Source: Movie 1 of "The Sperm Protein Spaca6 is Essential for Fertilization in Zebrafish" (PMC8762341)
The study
The authors made zebrafish carrying an 86-bp deletion in spaca6, a gene for a testis-expressed sperm membrane protein, and compare mutant and wild-type sperm to ask what Spaca6 does in fertilization.

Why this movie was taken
It is part of the basic comparison of sperm of the two genotypes, with no eggs present. Left panel: wild-type sperm; right panel: spaca6 knockout (spaca6-/-) sperm. Sperm were held in Hank's saline, activated by dilution in E3 medium, placed in a 10 µm thick chamber slide and imaged from 30 s after activation, by darkfield with a 10x objective. Sperm appear bright on black; brightness is scattered light, not a specific protein reporter. The methods say the sperm were also incubated with MitoTracker Deep Red. Clock in mm:ss, 00:00 to 04:09, 250 frames, so about 1 s per frame. Scale bars 100 µm.

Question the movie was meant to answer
How do wild-type and spaca6 knockout sperm compare in their movement after activation?

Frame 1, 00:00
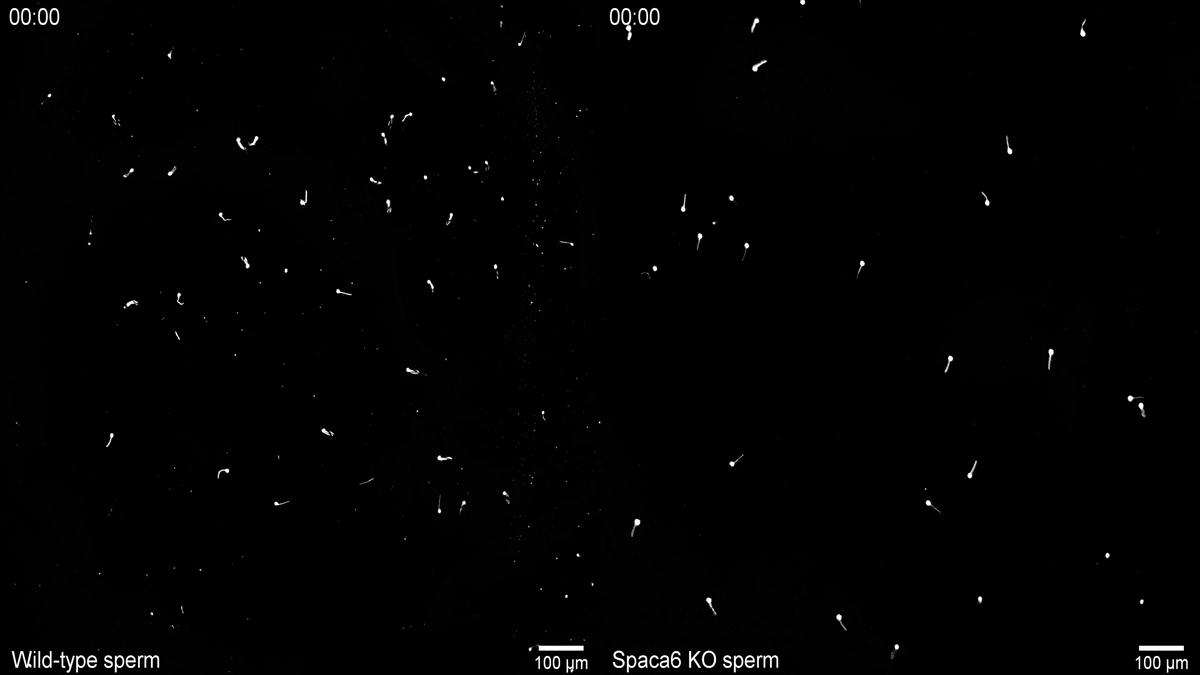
These are free-swimming zebrafish sperm with no eggs present, so the movie tests the swimming engine alone. Each cell has a compact head without an acrosome, a small mitochondria-bearing midpiece, and a flagellum whose dynein motors burn ATP to bend the axoneme. In the testis, and in isotonic Hank's saline, the sperm stay quiescent. From other work, the osmotic drop on dilution into a medium such as E3 shifts membrane potential and intracellular calcium and starts the beat. That beat lasts only a minute or so to a few minutes, a brief window in which to find the egg's micropyle. Spaca6 is a sperm membrane protein, so its loss could affect swimming or only a later step at the egg; this comparison addresses the first possibility.

Clock zero is already about 30 s after activation, so the onset of motility has passed. Many wild-type sperm have hooked or smeared tails, as expected of flagella beating during the exposure. The knockout sperm have formed heads and full-looking flagella, so no gross assembly defect is evident; most tails are straight or gently curved. That could mean weaker beating, but a single frame cannot show speed, and the sparser knockout field and its larger-looking heads may reflect sample density and scattering brightness.

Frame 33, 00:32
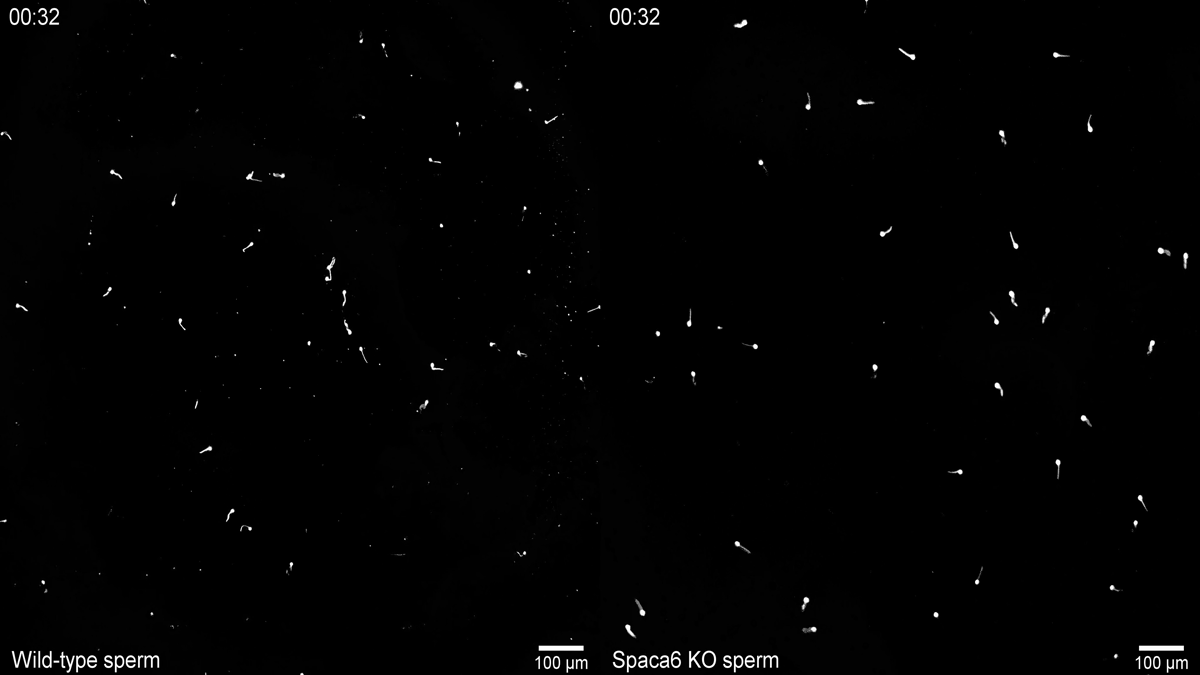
The knockout sperm population holds active swimmers beside cells carried only by the fluid. By 00:32 more than a dozen mutants swim head-first against or across the drift, nearly all at 24–32 µm/s after allowing for it, with kinked or smeared tails. Some cross several hundred micrometres. Mutant axonemes can therefore produce sustained propulsive bending: losing Spaca6 does not abolish motility.

The straight-tailed cells noted earlier slide together in parallel by about 200 µm, some tail-first, keeping their shape. That is passive transport, so these flagella have little or no effective beat. They are not all dead or spent. One drifts with a straight tail until about 00:31, then bends its flagellum and swims off at roughly 30 µm/s. Delayed activation or release from weak wall contact could explain it.

Wild-type sperm also include swimmers, at roughly 13–33 µm/s, and nearly still cells, and one that starts at about 17 µm/s stops by 00:20. At first more than half of the tracked wild-type cells swim but only about a quarter of the mutants. Swimmers entering from outside the field raise the mutant share to roughly 40%, so flow and sampling may explain much of that gap.

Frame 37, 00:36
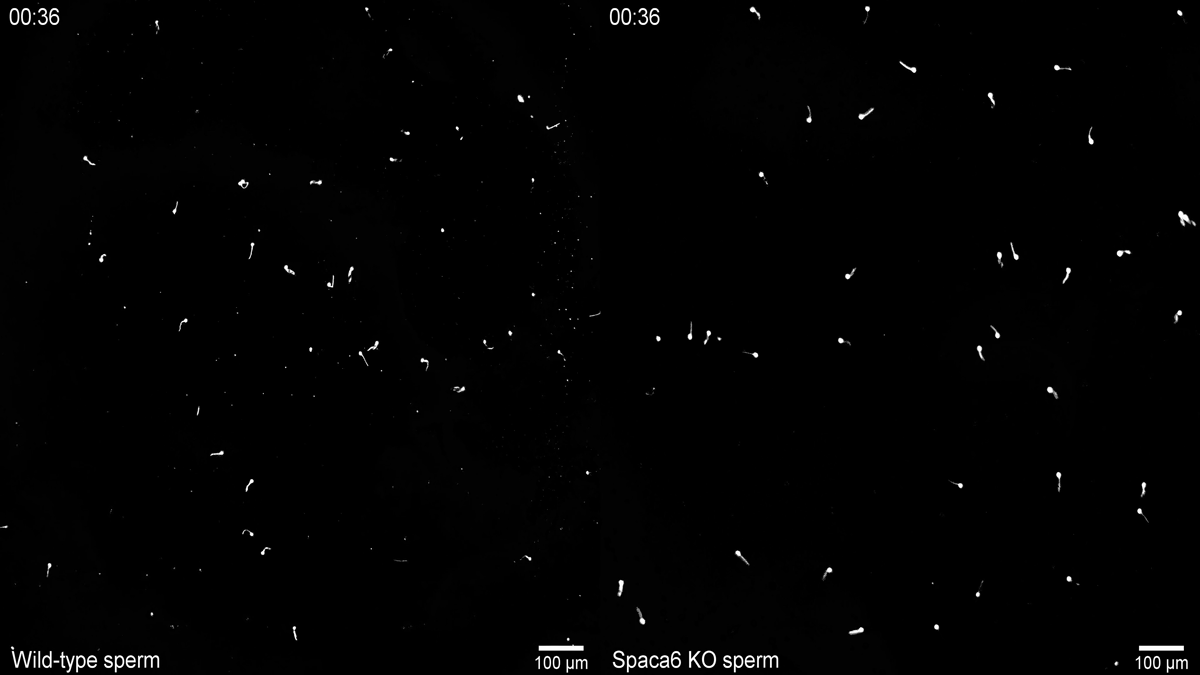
The swimming knockout sperm are holding near-steady forward motion, so their axonemes are turning ATP into repeated, propulsive bends, not occasional twitches. About sixteen travel head-first in smooth, gently curved paths, most covering roughly 85–100 µm in 4 s against or across the drift, while their tails change between kinked and smeared. One heading with the flow covers about 125 µm. The straight-tailed neighbours shift only about 25 µm, all the same way, which gives the local drift; allowing for it, nearly all the swimmers make roughly 23–33 µm/s whichever way they head. They include the former drifter that began beating about 5 s earlier.

Wild-type swimmers cover about 40–105 µm in the same time, roughly 12–28 µm/s in weaker flow, one turns almost on the spot with a curled tail, and a few straight-tailed cells barely move. The trackable mutants therefore show no speed deficit without Spaca6, which weakens the earlier suggestion of weaker knockout beating. One short interval in one field per genotype cannot establish equal speed or motile fraction. Non-swimmers in both genotypes suggest that immotility is not specific to Spaca6 loss.

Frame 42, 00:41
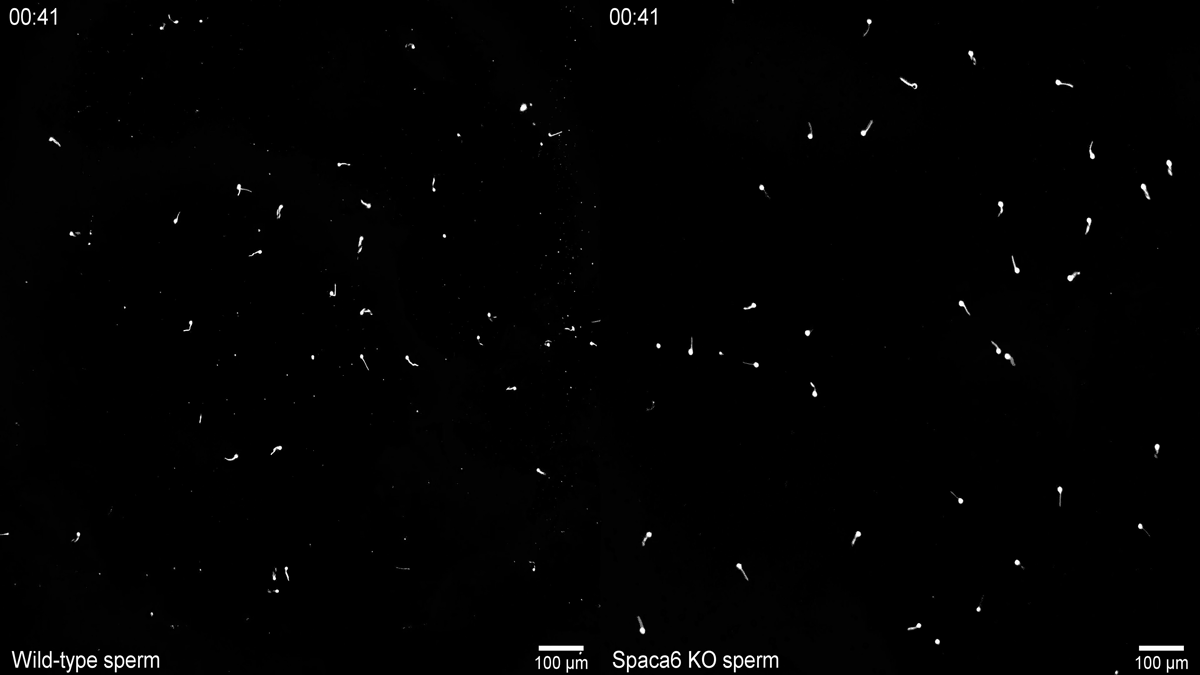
Knockout sperm are sustaining their swimming about 71 s after activation, so their flagella still have enough ATP for regular propulsive bends. Several move head-first about 100–120 µm in 5 s against or across the drift, in even steps. Straight-tailed neighbours shift up to about 35 µm with the flow; allowing for this puts the swimmers at roughly 25–30 µm/s, as before, so no decline is detectable yet. One knockout sperm curves through a broad turn, probably from an asymmetric beat, or partly from the drift. Two overlapping mutants separate and both swim on, arguing against sticking in that encounter.

Several wild-type sperm cover about 85–130 µm in the same time, while others barely advance. The cell that had been turning on the spot uncurls its tail but gains almost no ground; it may have lost effective beating. These ranges overlap, so the trackable swimmers still give no sign that Spaca6 is needed for propulsion, although motile fractions remain uncounted.

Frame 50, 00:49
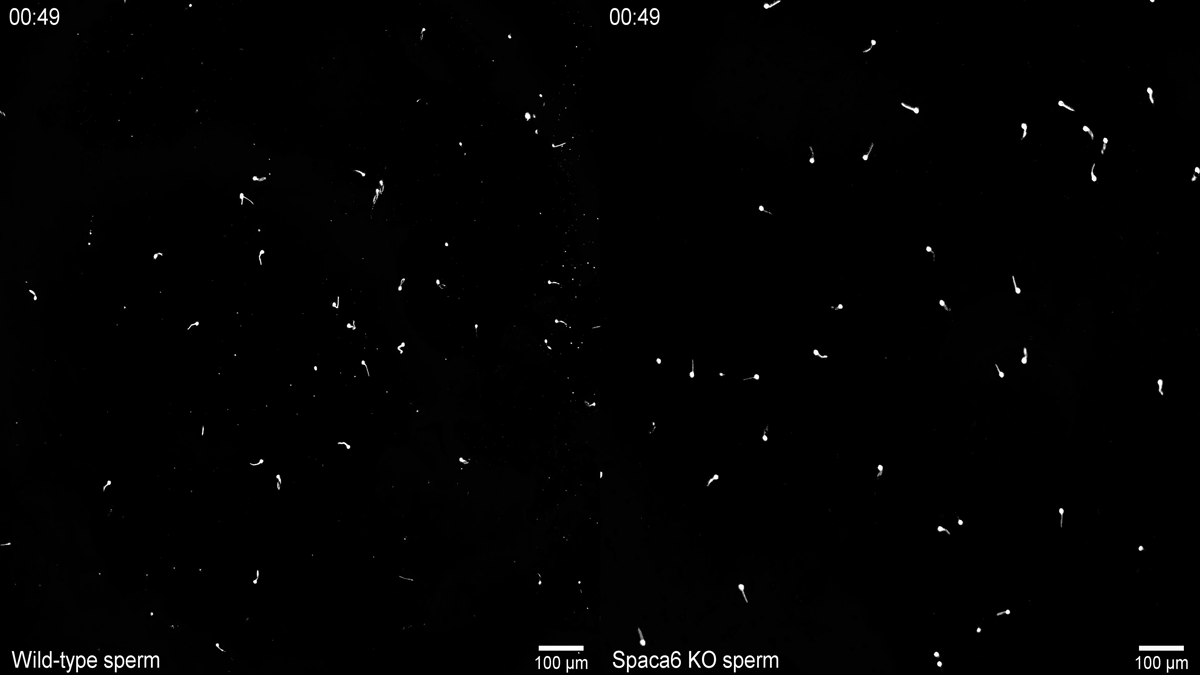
The knockout sperm are still converting ATP into sustained propulsion about 79 s after activation. Most tracked mutant swimmers travel head-first about 140–200 µm in 8 s, largely against or across the drift, in mostly even steps. Straight-tailed neighbours are carried about 40–55 µm by the flow; allowing for this, the swimmers make roughly 21–30 µm/s. One mutant at about 26 drops to about 13 µm/s in the last 2 s, too briefly to establish ATP depletion.

One knockout sperm bends its course with the drift, probably through an asymmetric beat. Two other swimmers pass very close to or over drifting straight-tailed cells and continue without dragging them along, further evidence against sticking.

Many wild-type sperm cover about 130–200 µm in weaker flow, roughly 15–28 µm/s, while others barely advance. The fastest cells of the two genotypes therefore match, and mutant swimmers still show no speed deficit. If fertilization fails without Spaca6, a step at the egg becomes the likelier place to look.

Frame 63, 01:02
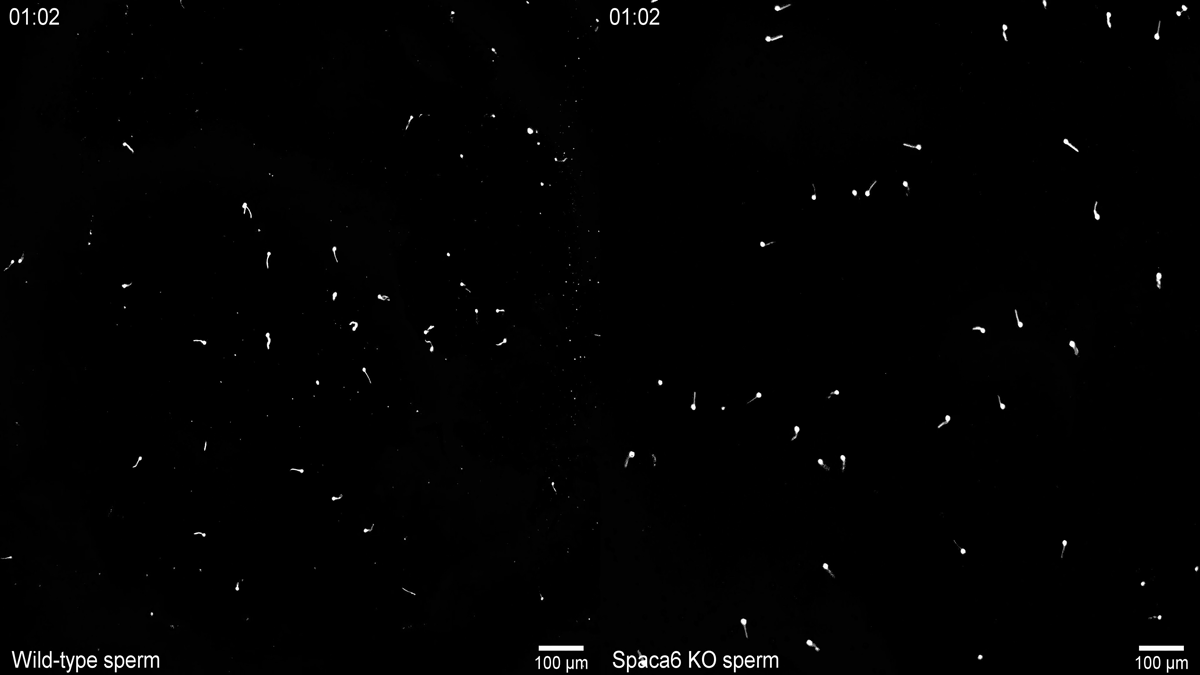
The knockout axonemes keep up their propulsive, steerable beat to about 92 s after activation. One mutant sperm makes a U-turn, switching from swimming with the drift to swimming against it, at roughly 24–30 µm/s. An asymmetric flagellar beat probably drives this turn, because drift alone would not carry the cell upstream.

Another mutant creeps forward for about 9 s at roughly 12 µm/s after allowing for drift, then reaches about 27 µm/s. Declining ATP cannot explain its slow phase; wall contact, or a beat adjusted by calcium, might. Most other mutants hold about 23–29 µm/s, showing no general fading, although one newly arrived cell makes only about 10. One swims across a straight-tailed drifter and separates without dragging it along.

Several wild-type sperm travel about 290–315 µm in 13 s, near 22–28 µm/s, while slower ones make 12–18 and others hardly advance. Swimmers of the two genotypes still overlap in speed, so these tracks continue to give no sign that Spaca6 is needed for propulsion or turning.

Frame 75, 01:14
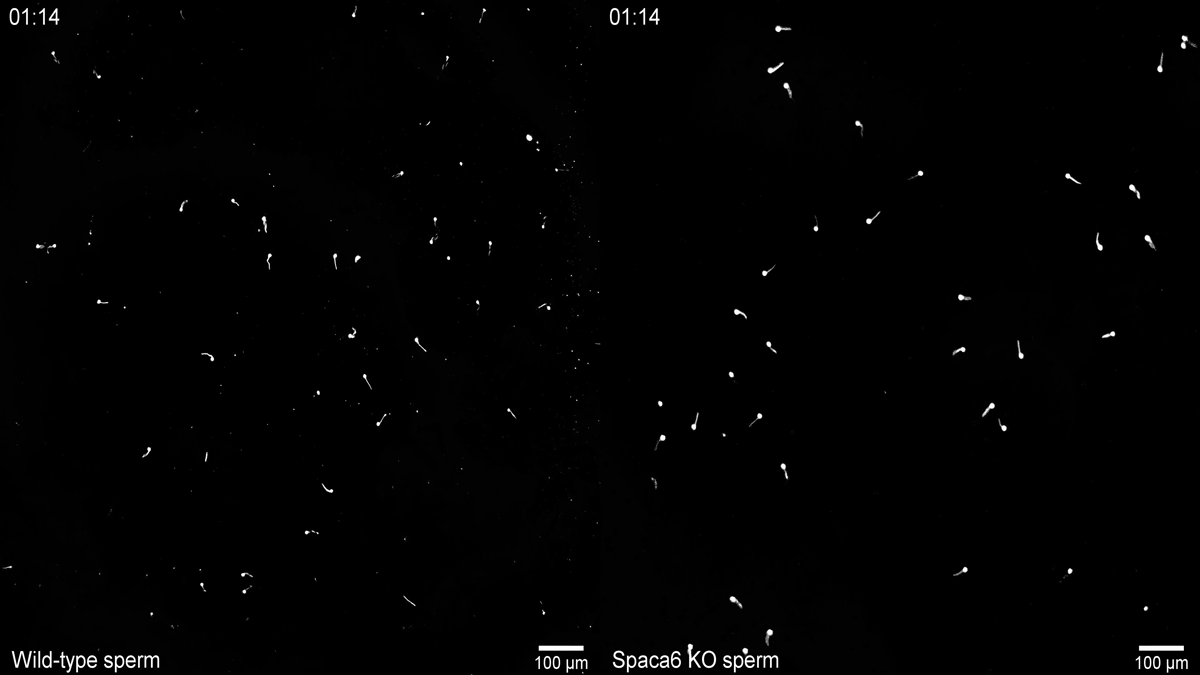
Most swimming knockout sperm still drive steady propulsion about 104 s after activation. At least seven tracked mutants keep head-first, gently curved courses at roughly 23–31 µm/s after allowing for drift, in mostly even steps, so ATP supply and dynein-driven bending are not failing across the population.

Individual flagella now differ more. One mutant drops from about 26 to 9 µm/s over the interval while keeping a bent tail. This is the cell that crept and recovered in the previous interval, so it has slowed twice with a full-speed spell between. Two others make only about 9–10 µm/s, one of which swam at about 25 at 00:49. Falling ATP could weaken their beats, but wall contact or a calcium-dependent change in waveform could too, as the earlier recovery shows.

One swimmer crosses a straight-tailed mutant, then continues while the other keeps drifting, again without visible sticking. Wild-type swimmers span a similar range, from about 8–16 up to 22–28 µm/s, while others barely advance. Slow spells are therefore not a mutant feature, and propulsion still appears independent of Spaca6.

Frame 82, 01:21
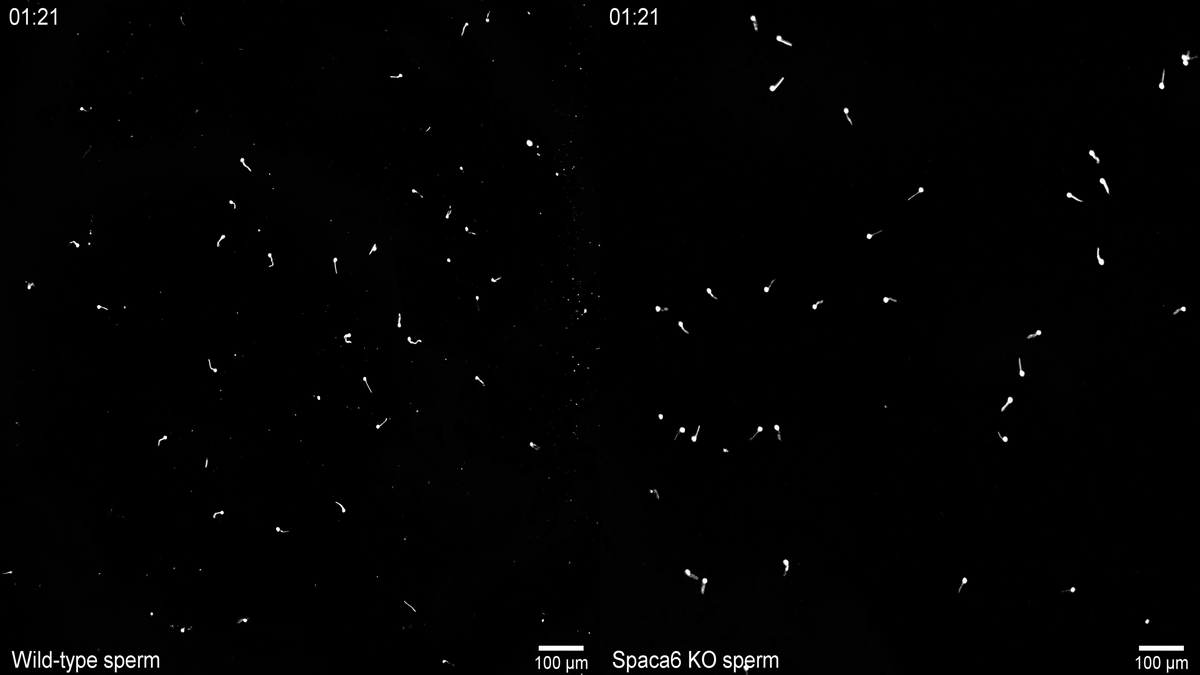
A straight-tailed knockout sperm that had drifted since the movie began starts to swim near 01:17, about 107 s after activation. It moves no faster than the flow until then, bends its tail, darts roughly 85 µm in 2 s, then continues more slowly and turns. Its flagellum therefore held usable ATP while idle, and its first burst is faster than any steady mutant swimmer. Release from weak wall contact or a late calcium signal could explain the start; this movie cannot separate them.

Most other swimming mutants hold about 23–29 µm/s after allowing for drift, whereas at least three advance at only about 8–10 with no recovery yet. Partial ATP loss is plausible for those, but unproven. One fast mutant crosses a straight-tailed drifter and leaves it behind, again without sticking.

Wild-type swimmers split in the same way: several make about 22–28 µm/s, others 8–14, and straight-tailed cells hardly move. Slow or immotile sperm are thus not confined to the mutant.

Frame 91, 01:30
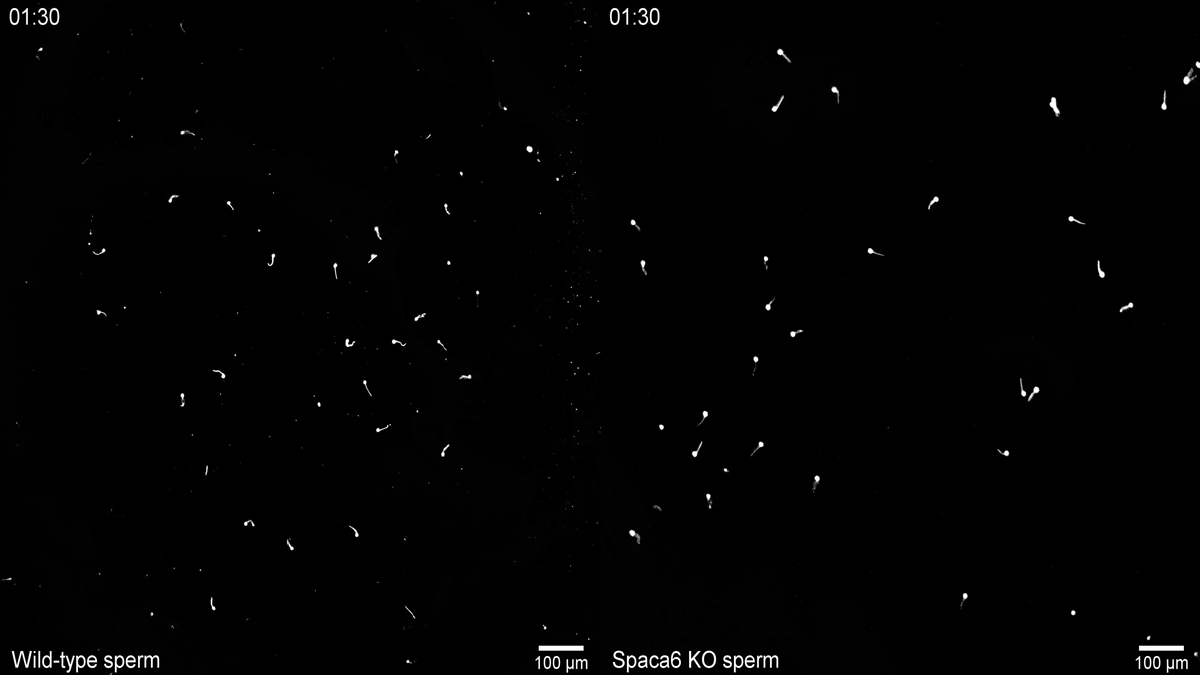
Another straight-tailed knockout sperm that had only been drifting, since entering the field near 00:15, starts to swim near the end of this interval, about 2 min after activation. It moves with the flow for roughly 7 s more, then bends its tail and advances head-first about 40 µm in 2 s after allowing for drift. That flagellum was therefore idle, not dead or out of ATP, as in the other late starters. The trigger is unseen; release from weak wall contact or a calcium-dependent change in beat could explain it.

Many mutants still sustain about 23–29 µm/s, and one turns while crossing a drifter and swims clear. Another catches a slower swimmer, but their overlap at the end cannot show attachment. Three mutants advance steadily at only about 8–10 µm/s, so ATP decline remains possible there.

Wild-type swimmers range from about 10–14 to 23–27 µm/s, while other cells barely move. The best wild-type and mutant cells match, so lasting motility still does not appear to require Spaca6.

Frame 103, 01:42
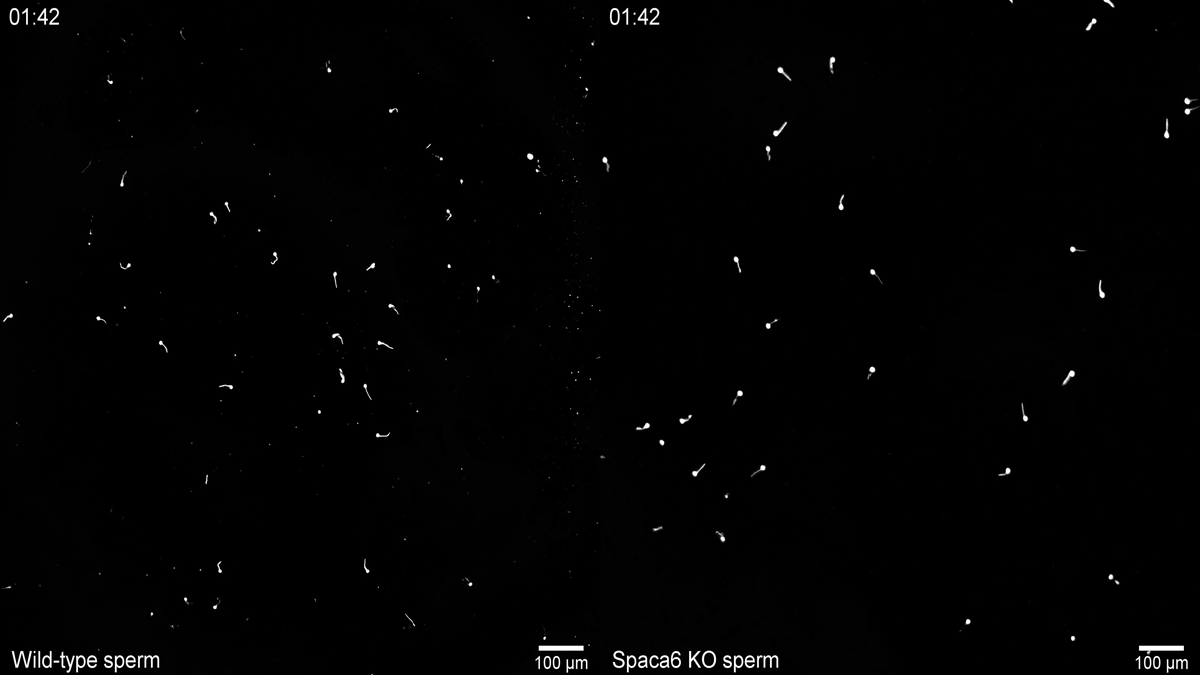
The knockout flagella can still drive fast, steered swimming about 132 s after activation. One mutant sperm makes a broad U-turn roughly 200 µm across, going from upstream to across and then down the drift. It keeps about 27–30 µm/s after allowing for flow, so its axoneme still has ample ATP and probably holds a lasting beat asymmetry rather than stalling and reorienting. In zebrafish sperm, raising calcium inside the cell makes the beat more asymmetric and the path more curved (PMC4749565).

The pair that overlapped at the end of the last interval separates within about 4 s, and both partners swim upstream on diverging paths at about 20–24 µm/s. That overlap was therefore a passing encounter, not lasting attachment.

Several other mutants hold about 22–27 µm/s, while three advance steadily at only about 9–10. Their sustained slowness fits a weaker beat, perhaps from falling ATP, but wall contact remains possible.

Wild-type sperm show the same split: several make about 22–27 µm/s, others 10–15, and straight- or curled-tailed cells barely move. Energy decline, if present, is patchy from cell to cell in both genotypes.

